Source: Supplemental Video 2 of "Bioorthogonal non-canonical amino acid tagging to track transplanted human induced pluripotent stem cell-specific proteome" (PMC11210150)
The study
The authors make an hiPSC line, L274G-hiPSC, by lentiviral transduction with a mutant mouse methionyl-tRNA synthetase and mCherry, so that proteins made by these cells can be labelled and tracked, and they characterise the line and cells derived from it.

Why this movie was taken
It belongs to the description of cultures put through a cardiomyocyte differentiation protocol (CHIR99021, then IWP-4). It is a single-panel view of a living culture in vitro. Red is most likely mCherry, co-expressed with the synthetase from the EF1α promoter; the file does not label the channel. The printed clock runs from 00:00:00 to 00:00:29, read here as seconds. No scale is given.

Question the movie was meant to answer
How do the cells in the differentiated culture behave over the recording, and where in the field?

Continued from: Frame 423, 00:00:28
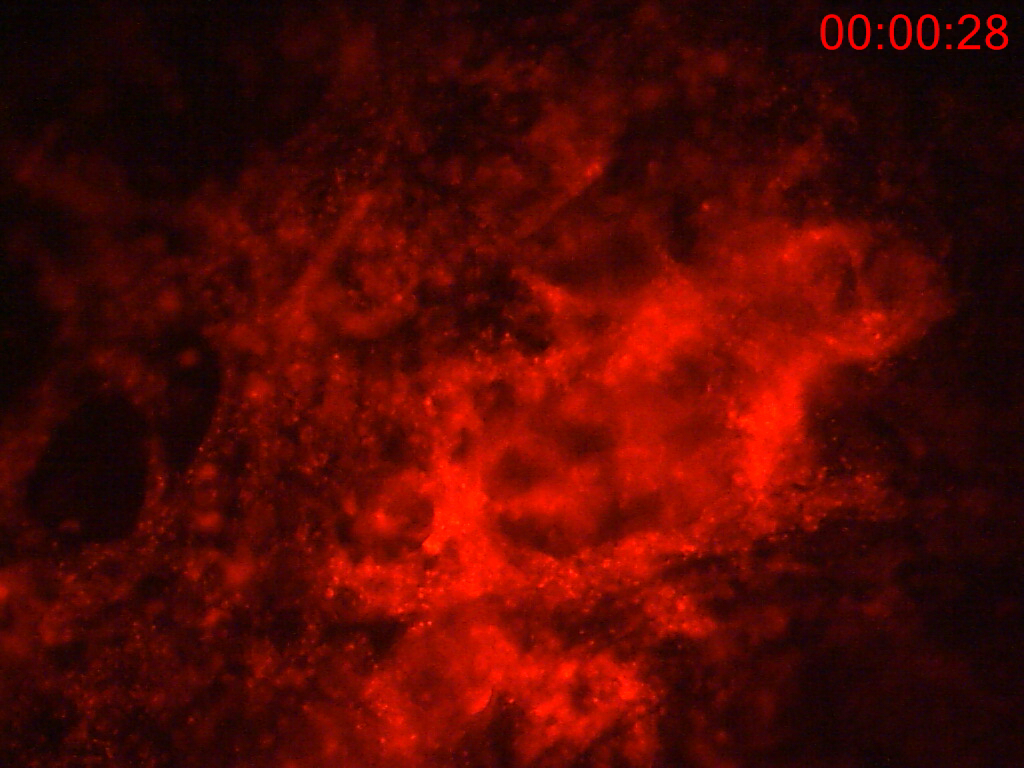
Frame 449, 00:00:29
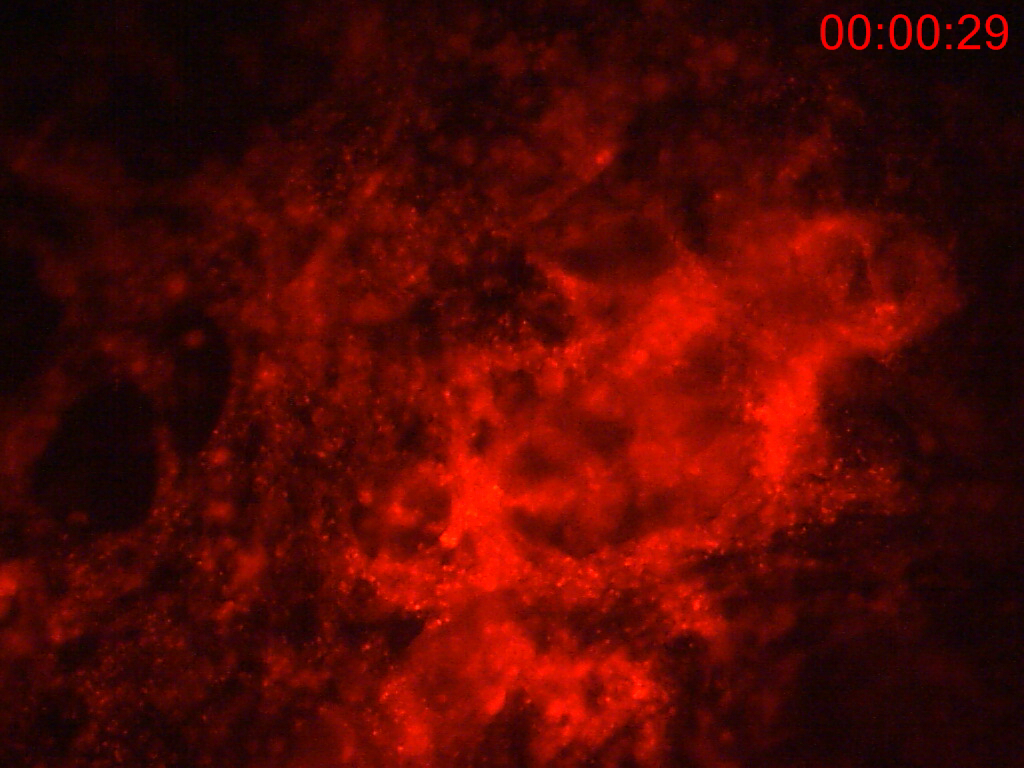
The culture, best read as coupled cardiomyocytes, completes one last contraction and lengthens again before the recording ends. The far ridge and outer lobe are drawn further toward the openings for about a quarter second as the mass shortens. The inner ridge and pointed upper border then swing back toward the far side over roughly half a second, together with the neighbouring openings. Around 29 s the far ridge springs outward within about a third of a second, while the upper border and openings swing toward the tissue above the mass, which lets go later, and then return.

This order repeats the opening movement, supporting the view that the recording began just after a beat's onset. The far ridge is the last large structure to be pulled in, not the first: the sheet beside the openings had already shrunk before it. Activation therefore probably travels from the openings' side toward the far side, although motion alone cannot separate electrical delay from slow mechanical transmission.

The tissue ends close to its resting positions on both sides, with slight settling still under way, so the deformation is almost fully elastic. Over the recording the beat recurs every 2-3.3 s, includes both sheet and mass, and shows no clear fatigue or independent second patch.

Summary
The culture behaves as coupled cardiomyocytes in a thick mass and in the sheet around it: excitation would release calcium, sarcomeres shorten, then calcium reuptake and elastic recoil restore length. Calcium and voltage are not measured, and the likely mCherry reports the transgene, not cardiac identity.

There are twelve contractions: one already under way at 0 s, then onsets near 2.7, 5.9, 9.0, 11.5, 14.1, 16.6, 18.7, 20.7, 23.1, 25.4 and 27.9 s. Intervals begin a little over 3 s, fall to about 2 s around 19-21 s, then lengthen to about 2.4 s.

Each beat crosses the field in the same order. The sheet beside the openings shrinks first and pulls the mass toward it, stretching the mass by about 2%. The mass then shortens, its ridges ending about 4% closer than at rest, and tissue beyond the far ridge shortens last, about 0.3 s after the sheet. The shortening is held, then released mostly within a quarter second, latest in tissue above the mass. Similar shapes return, without visible fatigue.

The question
The movie answers this well for timing and place. Nearly the whole field beats together, with rests between beats. Displacement is largest in the mass, far ridge and outer lobe, but the sheet moves nearly as much and shrinks by a similar 7-8% of its area, so it is probably contractile and not just dragged. No patch beats independently.

The first movement is on the openings' side at or beyond the field edge, so the starting site may be out of view. Tilt in depth could distort the strains. Individual cells and the cell line remain unresolved.

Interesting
The beat rate rises, then eases, while the shortened phase stays near 0.9 s; mostly the rest changes. Warming is one possibility, since hiPSC cardiomyocytes beat faster when warmer (PMC10098744), but illumination or spontaneous variation are others. I am confident of the timing, not the cause. Longer recordings with controlled temperature and varied light would test it.

Tissue ahead of the contraction is stretched before it shortens, in every beat. Sequential activation would do this, but electrical order need not match contraction order in such sheets (PMC7511828), and firmly attached monolayers can show multiphasic motion despite identical action potentials (PMC9299844). Confidence in the mechanical order is high, in its electrical cause moderate; wider voltage or calcium imaging with displacement mapping would test it.

The likely mCherry is present in tissue that contracts, so the transgene probably stays active in at least some cardiomyocytes, which matters for tracing their labelled proteins. Confidence is low without cell identities; troponin and stromal-marker staining alongside mCherry and metabolic labelling would test it.

